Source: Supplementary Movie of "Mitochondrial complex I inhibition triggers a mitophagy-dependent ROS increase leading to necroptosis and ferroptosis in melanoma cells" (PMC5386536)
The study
The authors treat two human BRAF V600E melanoma cell lines, G361 and SK-MEL-28, with the complex I inhibitor BAY 87-2243 and test how the cells respond, including whether the mitochondrial permeability transition pore (mPTP) is involved.

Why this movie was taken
It illustrates the assay used to study mPTP opening under controlled illumination. Living G361 cells are stained with TMRM, a fluorescent cation that accumulates in the mitochondrial matrix according to the membrane potential. The opening title card names the cells, dye and a 1 s interval. Three panels follow. Left: apparently the TMRM fluorescence (grey), with a running number, probably the image number. Middle: apparently the difference image, each image minus the one before, so dark means signal fell and bright means it rose. Right: a blue-cyan panel on black, not explained; probably processed from the same sequence. No drug treatment is stated for these cells. No scale bar is given.

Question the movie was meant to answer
Does the mitochondrial TMRM signal change from image to image during illumination, and if so where, how often and does it recover?

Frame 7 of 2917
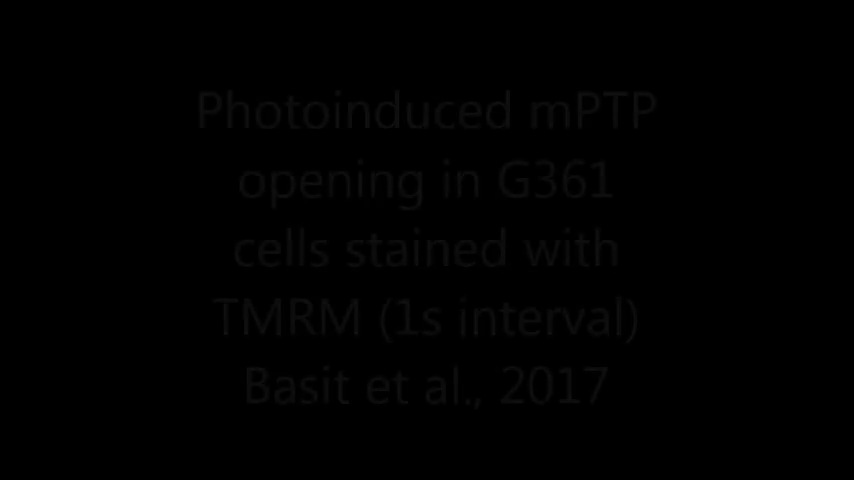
G361 melanoma cells keep their mitochondria charged: the respiratory chain, fed partly through complex I, pumps protons out of the matrix and leaves it electrically negative, by roughly 150 mV or more in most cells. ATP synthase spends that gradient to make ATP. TMRM, a membrane-permeant cation, follows the voltage into the matrix, so a mitochondrion that depolarises releases dye within seconds, and one that recovers takes it up again.

The suspected switch is the mPTP, a large, non-selective inner-membrane channel whose molecular identity is still debated. In other cells, matrix calcium and oxidants favour its opening, and cyclophilin D sensitises it. Brief openings dissipate the potential reversibly; sustained ones can swell mitochondria and lead to cell death. Here light is the trigger: excited TMRM probably generates reactive oxygen species right inside the matrix, so the dye is both stressor and reporter.

No cells are visible yet, so their starting potential is unknown; the frame holds only a title card fading in, which names photoinduced mPTP opening and a 1 s interval. That title is the authors' interpretation. A TMRM drop alone would show depolarisation, and bleaching, movement or focus drift could also lower the signal.

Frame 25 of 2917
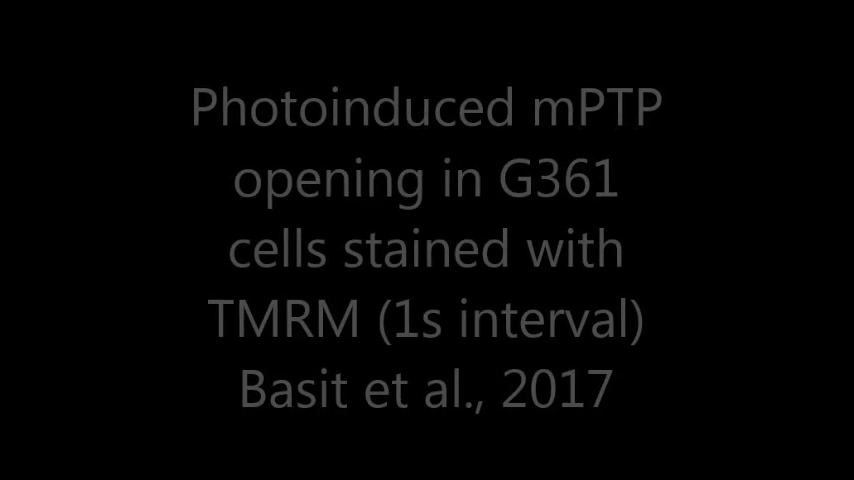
The G361 mitochondria are still out of view: only the title card has brightened, so this interval says nothing about their potential, and the fade-in must not be read as TMRM uptake.

The stated 1 s interval does set which mitochondrial behaviour can be caught. In other cell types, single mitochondria can depolarise and recharge over seconds to tens of seconds, slow enough to follow at this rate, whereas a sub-second flicker could fall between images. If the cells do respond, the spatial extent of each TMRM drop will be informative: loss from one isolated organelle would point to a local trigger, while simultaneous loss along a connected stretch would suggest a shared, electrically continuous matrix.

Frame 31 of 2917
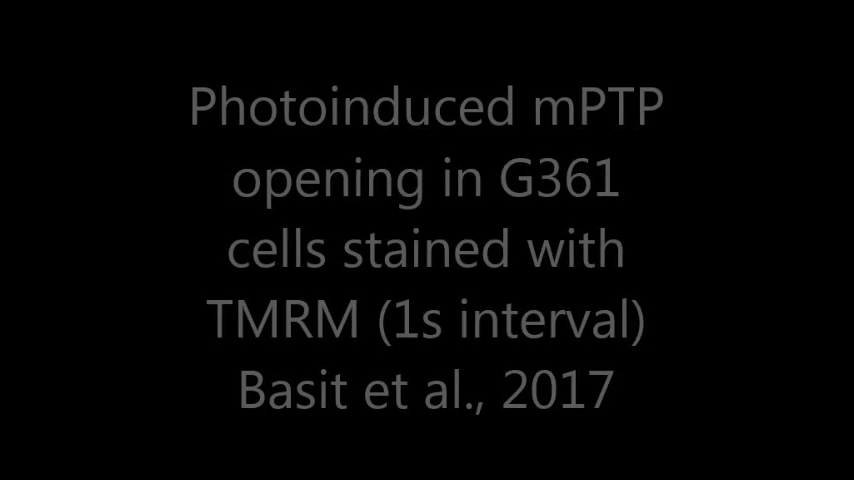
The G361 mitochondria still cannot be seen. Only the title card is a little brighter, so nothing has been learned about their membrane potential, their response to light or their recovery.

When the cells appear, one point will limit the interpretation. A mitochondrion can lose TMRM because the mPTP opens, but also because another inner-membrane channel opens or because proton pumping fails under oxidative stress, and the dye reports all of these as the same fall in voltage. In other cells, the mPTP is usually implicated by showing that cyclosporin A, which binds cyclophilin D, makes such events rarer or later, or by following the loss of a matrix-trapped dye such as calcein. The card mentions neither, so this movie by itself can probably show depolarisation but not identify the pore.

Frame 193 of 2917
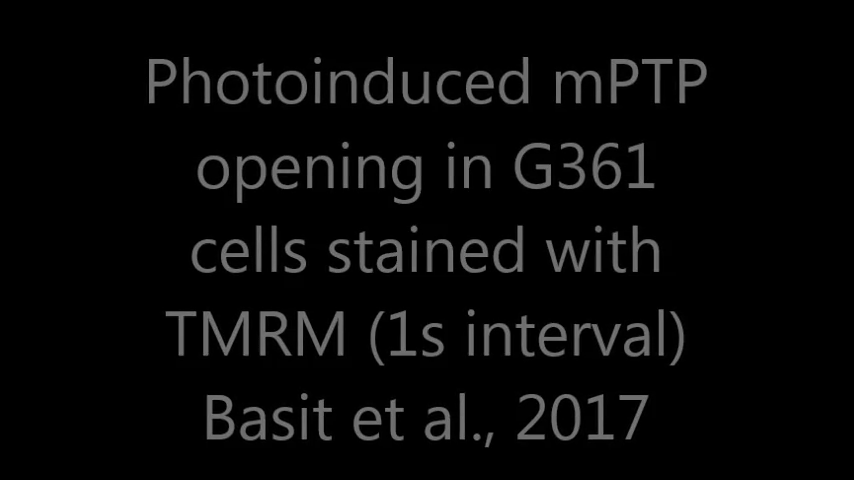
The G361 mitochondria have still not appeared: the title card reached full brightness and is now fading out, so their potential and any response to light remain unknown. The fade is an edit and not a loss of TMRM.

How the mitochondria were loaded will matter once they are visible. At low, non-quenching TMRM concentrations, a depolarising mitochondrion dims as dye leaves the matrix. At high loading, packed dye molecules quench one another, so the same release can briefly brighten the signal, especially in the surrounding cytosol. The card gives no concentration. In the difference image, a mitochondrion that loses potential in place should leave a dark patch in its own shape, with a bright one later if it recharges, whereas one that merely moves should leave a dark and a bright edge side by side.

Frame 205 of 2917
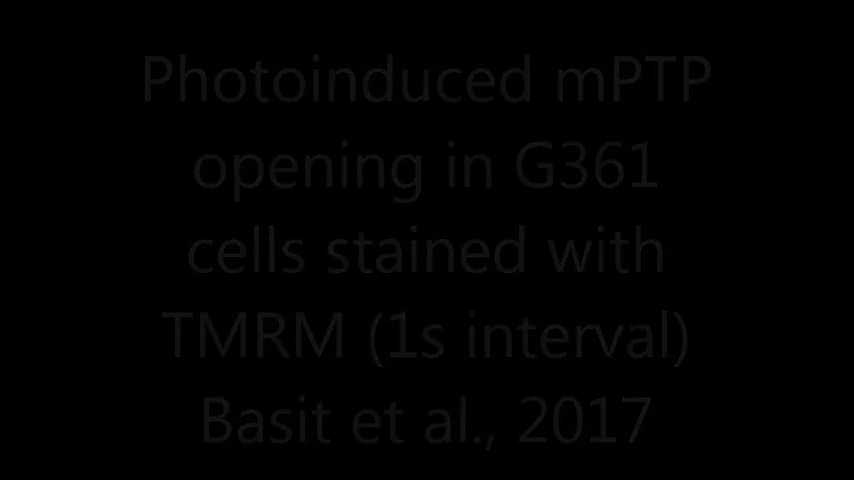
The G361 mitochondria remain out of sight: the title card has almost finished fading to black, so this interval adds nothing about their potential, their response to light or their recovery.

One further control on the dye is worth having in mind before the cells appear. TMRM concentrates in two steps, first across the plasma membrane into the cytosol and then into the matrix, so a plasma membrane that depolarises would also lower mitochondrial signal, although the mitochondria themselves stayed charged. That loss should be gradual and shared by every mitochondrion in the cell. A fall confined to one mitochondrion while its neighbours in the same cytosol hold their dye would instead point to a change in that organelle's own inner membrane. No drug is stated, so any such events would probably reflect light and dye stress rather than complex I inhibition.

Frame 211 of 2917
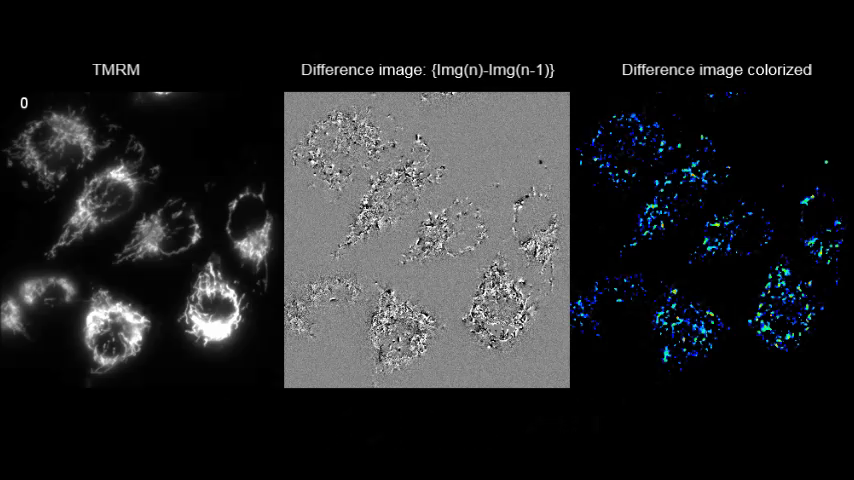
The G361 cells come into view with their mitochondria charged: TMRM is concentrated in threads and networks packed around dark nuclei and reaching into the tapered ends of several cells, while the surrounding cytosol is much dimmer. The inner membranes are therefore holding a potential at image 0, and the threadlike form argues against widespread swelling or fragmentation. Some cells are brighter than others, but cell thickness, focus and plasma membrane potential all affect dye signal, so this does not rank their mitochondrial voltage.

The difference image shows fine dark and bright marks side by side along the mitochondria, including the thin perinuclear strand of the rightmost cell. That pattern fits small movements plus photon noise better than dye loss, and no whole mitochondrion or connected stretch stands out as dark. The third panel is labelled as the same difference colorized, so its scattered speckles are not independent evidence of depolarisation. This is the baseline; recovery cannot yet be judged.

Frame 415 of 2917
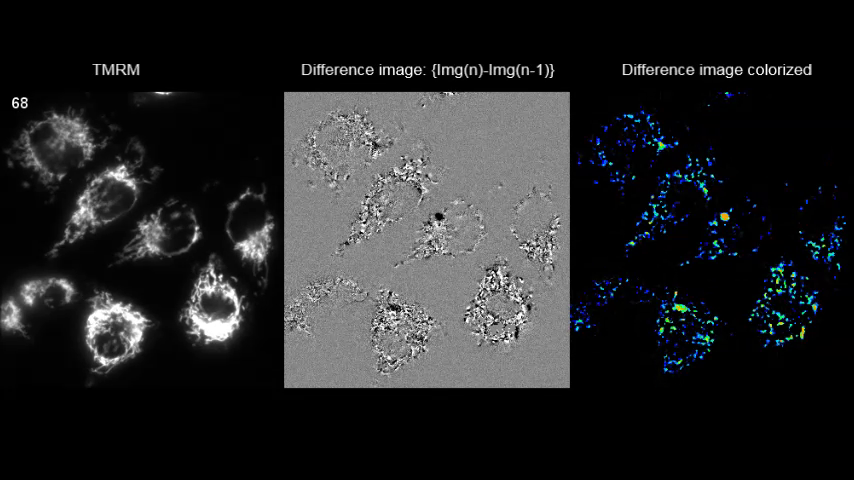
Small groups of G361 mitochondria now lose membrane potential abruptly, after networks that stayed charged for most of the first minute. The largest loss comes first, in the bright right-hand cell: at image 60 a curved stretch beside its nucleus darkens while the cytosol on both sides brightens, and at 61 the whole band darkens. TMRM leaving a connected stretch of matrix and then spreading away would look like this; sideways movement would not brighten both flanks. At 68 a compact, unpaired patch discharges in the central thread-rich cell, at the edge of the cluster beside its nucleus. Smaller patches, in the right-hand cell at 50 and the lower bright cell at 68, may be similar. The strongest colorized spots match the dark patches, so that panel probably emphasises losses.

Surrounding mitochondria keep their TMRM, which argues against plasma membrane depolarisation or uniform bleaching. The delay fits local photo-oxidative damage building to a threshold, probably opening the mPTP or another inner-membrane leak. Part of each bright cell saturates the TMRM display, so small early losses there could be hidden, and recovery cannot be judged yet.

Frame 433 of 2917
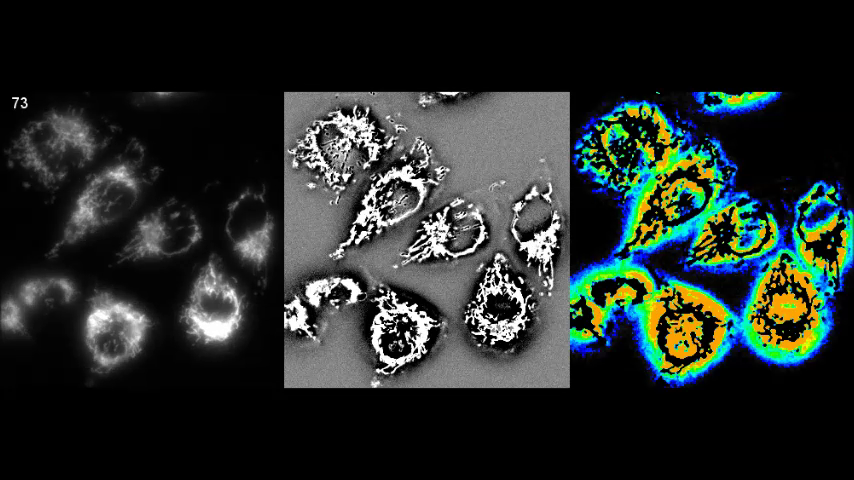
The G361 mitochondria give no sign of a new depolarisation here; the whole field has gone out of focus and partly back. By image 73 TMRM is blurred in every cell, yet threads and perinuclear networks remain recognisable. The differences reverse within seconds: at image 71 the mitochondria darken and their surroundings brighten, and at 73 the mitochondria brighten while the surroundings darken. The difference shown at a given image matches the step to the next TMRM image, so the brightening beside the blurred image 73 is the return to focus.

Dye leaving the matrix could brighten the cytosol, and recharging could draw it back, but separate cells share no inner membrane to synchronise them, and the haloes spread beyond the cell outlines. The mitochondrial brightening at 73 is therefore not good evidence of recovery. The colorized panel marks mitochondria at 71 and their surroundings at 73, supporting the reading that it shows losses.

The compact patch at image 68 preceded this disturbance and remains a candidate event, but its recovery cannot be judged until focus settles.

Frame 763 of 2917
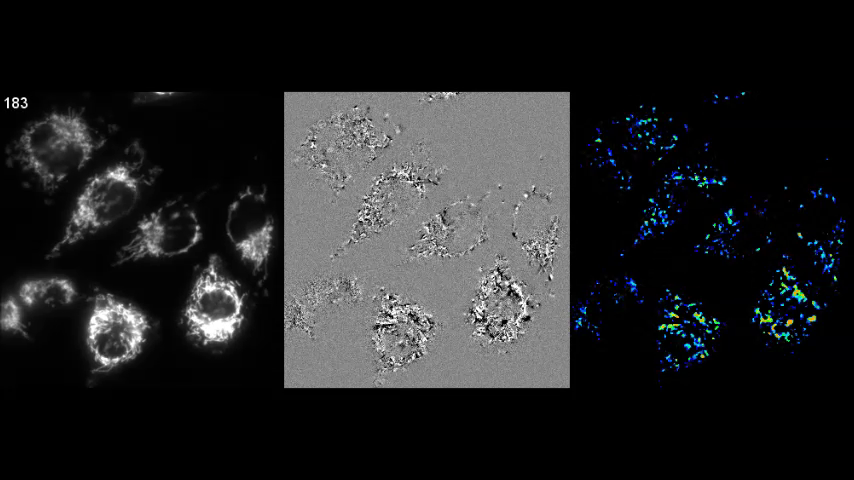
G361 mitochondria now both discharge and recharge while their networks stay charged through about three minutes of imaging. Once focus returned, TMRM again filled sharp threads in every cell, so the disturbance at images 71–73 was optical. In the thread-rich cell, the patch that lost potential at 68 had fallen by about a third relative to its cell and refilled by more than half within about 20 s.

The clearest new event is in the central tapered cell at 125–126: a branched stretch above its nucleus loses about 30% of its TMRM within about 3 s while its flanks brighten, as released dye should. By 128 the same stretch is brightening, and it regains roughly two thirds of the loss in about 20 s, which fits a brief inner-membrane leak followed by renewed proton pumping. At 126 a group beside the right-hand bright cell's nucleus and others in its lower neighbour also discharge, and at 128 losses follow the right-hand cell's lower edge. Scattered sites fit local oxidative triggers.

In the two bright cells nuclear-region TMRM has begun to rise, which could be dye leaking slowly from mitochondria. Lasting mPTP opening across whole cells is not evident.

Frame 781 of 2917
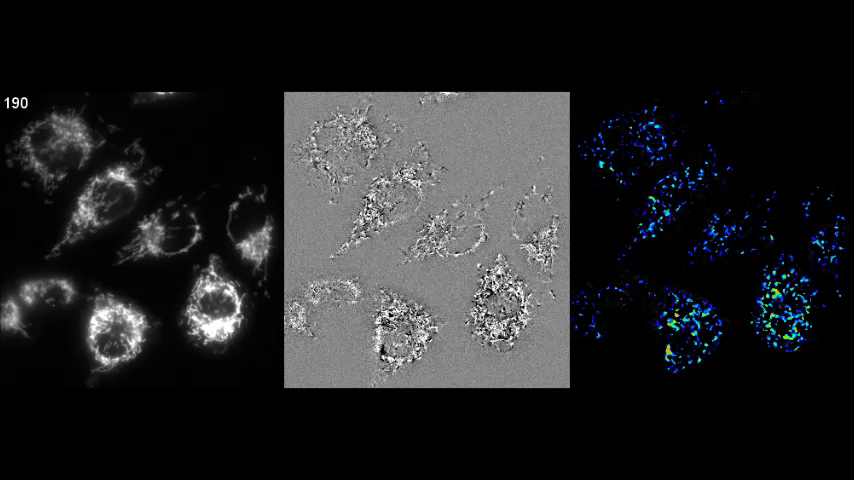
The G361 mitochondria keep their potential across this interval; the large change at images 186–188 is almost certainly a second focus shift, not a wave of pore opening. At 186 the threads brighten while the gaps between them and the haloes outside the cells darken, as expected when the mitochondria sharpen. At 188 the networks darken in every cell while nuclear regions and surroundings brighten. By 190 the differences are small again and TMRM fills the same networks. Separate cells would hardly discharge and recharge in step within about 4 s, and the dark haloes lie where there are no mitochondria. A repeat roughly 115 images after the first disturbance could reflect refocusing.

Either side of the shift, losses remain local: an elongated one in the right-hand bright cell at 185, and a compact one at the edge of its lower neighbour at 190. These could be small depolarisations, but the one at 190 follows the refocusing so closely that residual drift or movement is a serious alternative. Recovery at these sites is not shown.

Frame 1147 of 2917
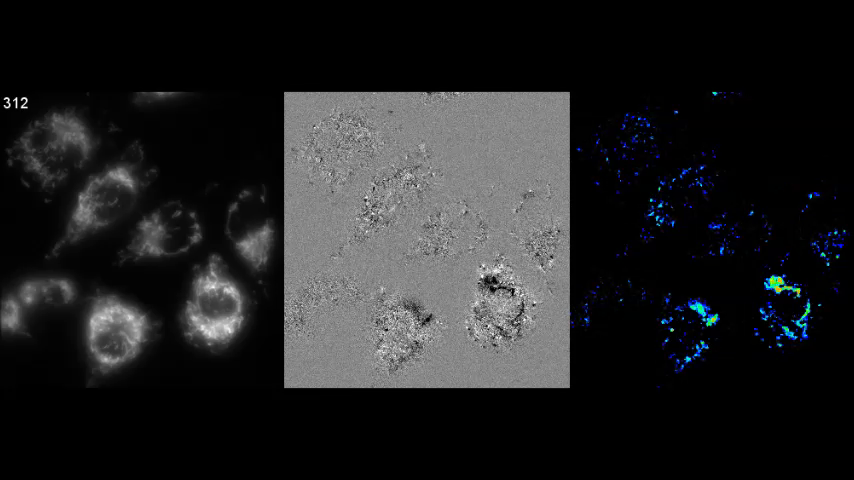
Connected stretches of mitochondria in the right-hand bright G361 cell now discharge together and release their TMRM into the surrounding cytosol. At image 306 a long curved stretch along the far side of its nucleus darkens while the nuclear region and the cytosol outside brighten strongly; at 308 that outer cytosol dims again as the dye spreads. The stretch loses about 15% of its signal and the nuclear signal rises by about 7% and stays up, which neither movement nor bleaching would do. A continuous matrix could discharge as one unit, or oxidants from one mitochondrion could trigger its neighbours, as described in other cells.

The sites also repeat. The group beside the same nucleus that discharged at 126 does so again at 225, 268 and 311–312, each time with potential to lose, so it had kept or regained charge in between. Its lower neighbour has losses at 225 and 312, the thread-rich cell along its curved strand at 268, and the rightmost cell on its thin strand at 215.

Focus slips in every cell from about 303 to 310, so loss of thread detail cannot be read as swelling. Both bright cells still hold much of their TMRM; complete collapse has not occurred.

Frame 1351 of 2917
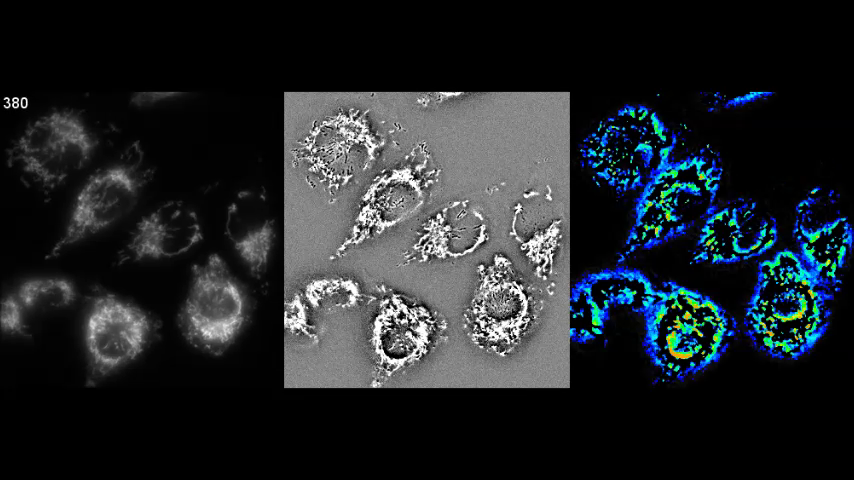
Mitochondria in the right-hand bright G361 cell discharge repeatedly at the same sites, and they recharge between. The group beside its nucleus loses about a quarter of its TMRM at image 335, in a compact, unpaired loss; the site brightens at 341–343, has regained most of the loss by about 20 s, and discharges again at 361–363. The curved stretch along the nucleus's far side darkens at 346–347, 368 and 375. Repeated fall and return at one site fits reversible opening of the mPTP or another leak, with local oxidative damage or calcium keeping those membranes near threshold.

Compact losses appear low in both bright cells at 356–357, and the one in the lower cell brightens again at 358. The central tapered cell has one beside its nucleus at 313, and at 347 and 368 a spot darkens beside the rightmost cell's strand, so dimmer cells take part too.

Every cell stays blurred until refocusing at about 353–355, and another brief focus change at 380 makes mitochondria brighten and haloes darken everywhere; neither is mass recharging. All cells are now roughly a quarter to a third dimmer than at the start, quiet ones included, so bleaching probably explains much of that.

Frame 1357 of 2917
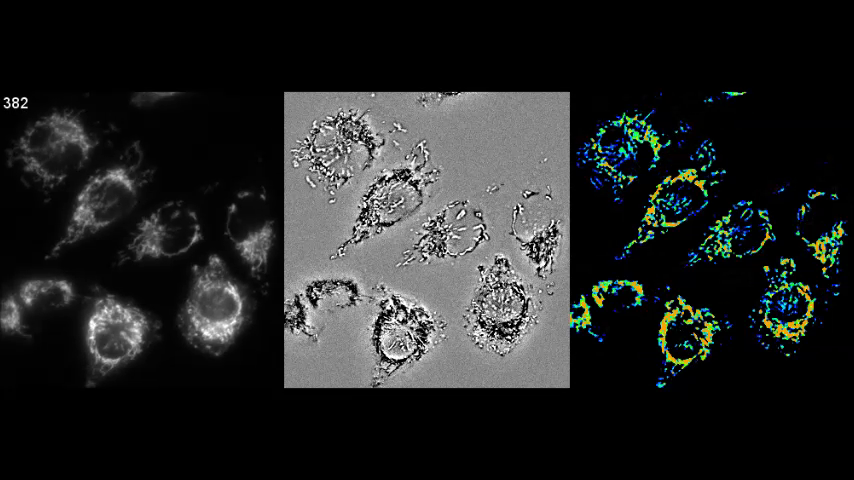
The G361 mitochondria remain charged here, and the losses in every cell at image 382 are most likely the tail of the focus change rather than a wave of pore opening. The perinuclear networks darken in all cells at once, while fine threads over or under several nuclei brighten, most clearly in the lower bright cell. Mitochondria at different heights would behave this way as the focal plane moves, whereas separate cells have no obvious means of discharging within the same second or two.

The sharper TMRM image shows intact threads and filled networks, which argues against widespread swelling or lasting depolarisation after about six minutes of light. The right-hand bright cell still holds dye around its nucleus, where losses had recurred, which fits partial or reversible discharge. Its nuclear region is nevertheless brighter relative to its mitochondria than at the start, so some dye has probably leaked out for good. Any single-mitochondrion event during this shift would be hidden.

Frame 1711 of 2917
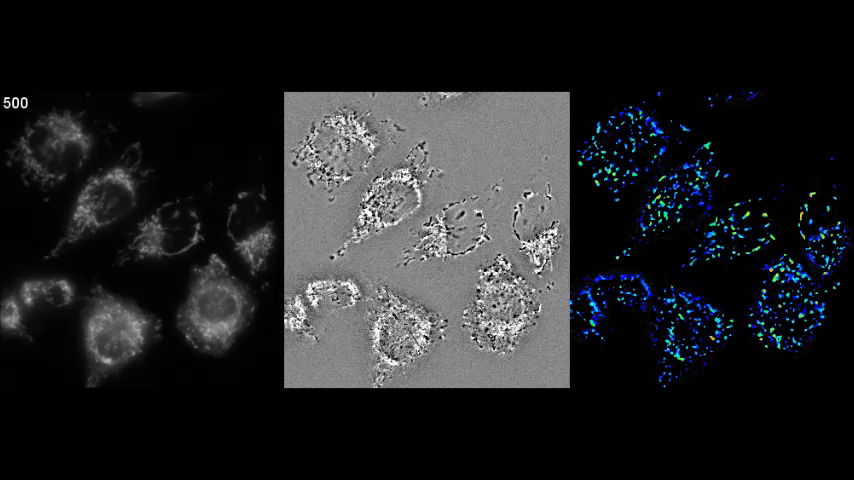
Many mitochondria in the right-hand bright G361 cell have now probably lost potential lastingly, and its lower neighbour is following. From image 401 to 405 a curved perinuclear stretch in the right-hand cell discharges along the side where losses had recurred. By 442 its threads have given way to a diffuse TMRM haze that fills the cytosol and nuclear region, which is now half as bright as its mitochondria, against a seventh at the start. The lower cell keeps much of its network until about 442, has compact losses at 460 and 480, and reaches the same ratio by about 480.

Dimmer cells keep their threads and dark nuclei, so focus alone cannot explain this. Nuclear signal in the two failing cells has doubled although every cell is bleaching, as released dye should do; sustained mPTP opening is one possible cause. Repeated reversible discharge has thus probably ended in failure here.

Elsewhere discharge stays reversible. A compact patch in the upper-left cell loses over 40% of its TMRM at 420 and one in the thread-rich cell's tapered end does so at 460; both regain more than half within about 10 s. The field-wide change at 500 fits another focus shift, not mass recharging.

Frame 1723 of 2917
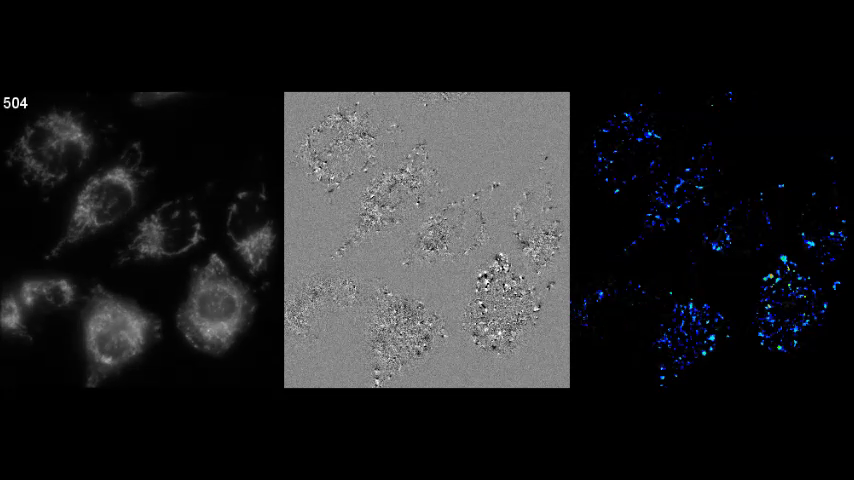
The two failing G361 cells stay failed through this interval, and the sweeping loss at image 502 is almost certainly another focus excursion rather than a wave of pore opening. Every cell blurs and its networks darken together, including cells that had stayed quiet, yet by 504 the dimmer cells have most of their TMRM thread contrast back, though slightly less than before the shift, and differ little from one image to the next.

That return helps, because the right-hand bright cell and its lower neighbour were already hazy before the shift and remain so after it, which strengthens the case for TMRM released into their cytosol.

The right-hand cell also remains the most active at 504, with coarse dark and bright spots scattered through its cytoplasm. Many lie side by side, so small mitochondria that still hold dye are probably shifting position, perhaps after fragmenting. Some could instead be discharging and recharging out of step, but one difference image cannot separate these, so recovery in that cell is still not shown.

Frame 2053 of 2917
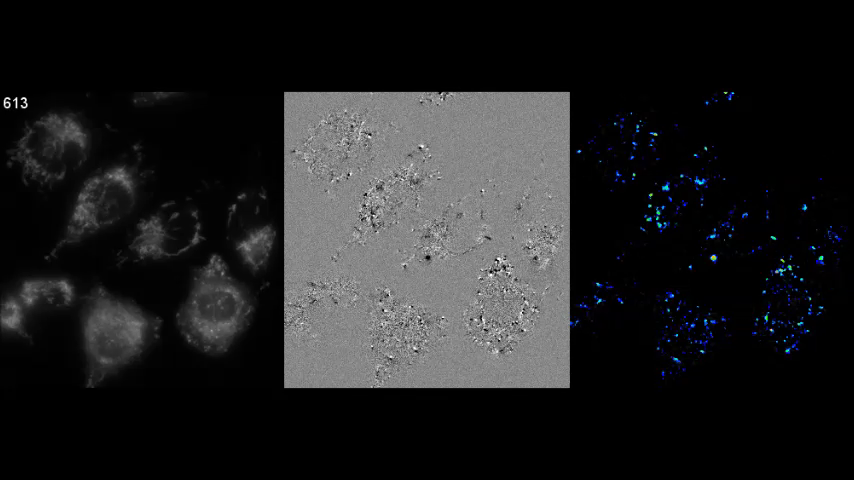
The lower bright G361 cell now loses most of its remaining mitochondrial contrast, while dimmer cells still charge their networks and discharge only a few mitochondria at a time. At image 521–522 a compact, unpaired loss near the lower cell's base probably marks a surviving cluster depolarising, and its TMRM does not return. By 613 haze fills that cell, nuclear region included, with almost no threads left, as expected for sustained inner-membrane leak through the mPTP or another route. The nuclear region stays at nearly 0.6 of the mitochondrial signal in both failed cells, so their release looks largely complete; the right-hand one still keeps a perinuclear ring and scattered spots.

The thread-rich cell above them shows the opposite outcome. Its isolated curved strand loses about a third of its TMRM at 540, stays low for some 10 s, then regains about half by 20 s and nearly all within a minute. Another of its mitochondria loses over 40% at 560 and refills on a similar course. A site on the rightmost cell's thin strand discharges at 528–530 and again at 591. Dimmer cells are therefore not exempt, but here their inner membranes reseal.

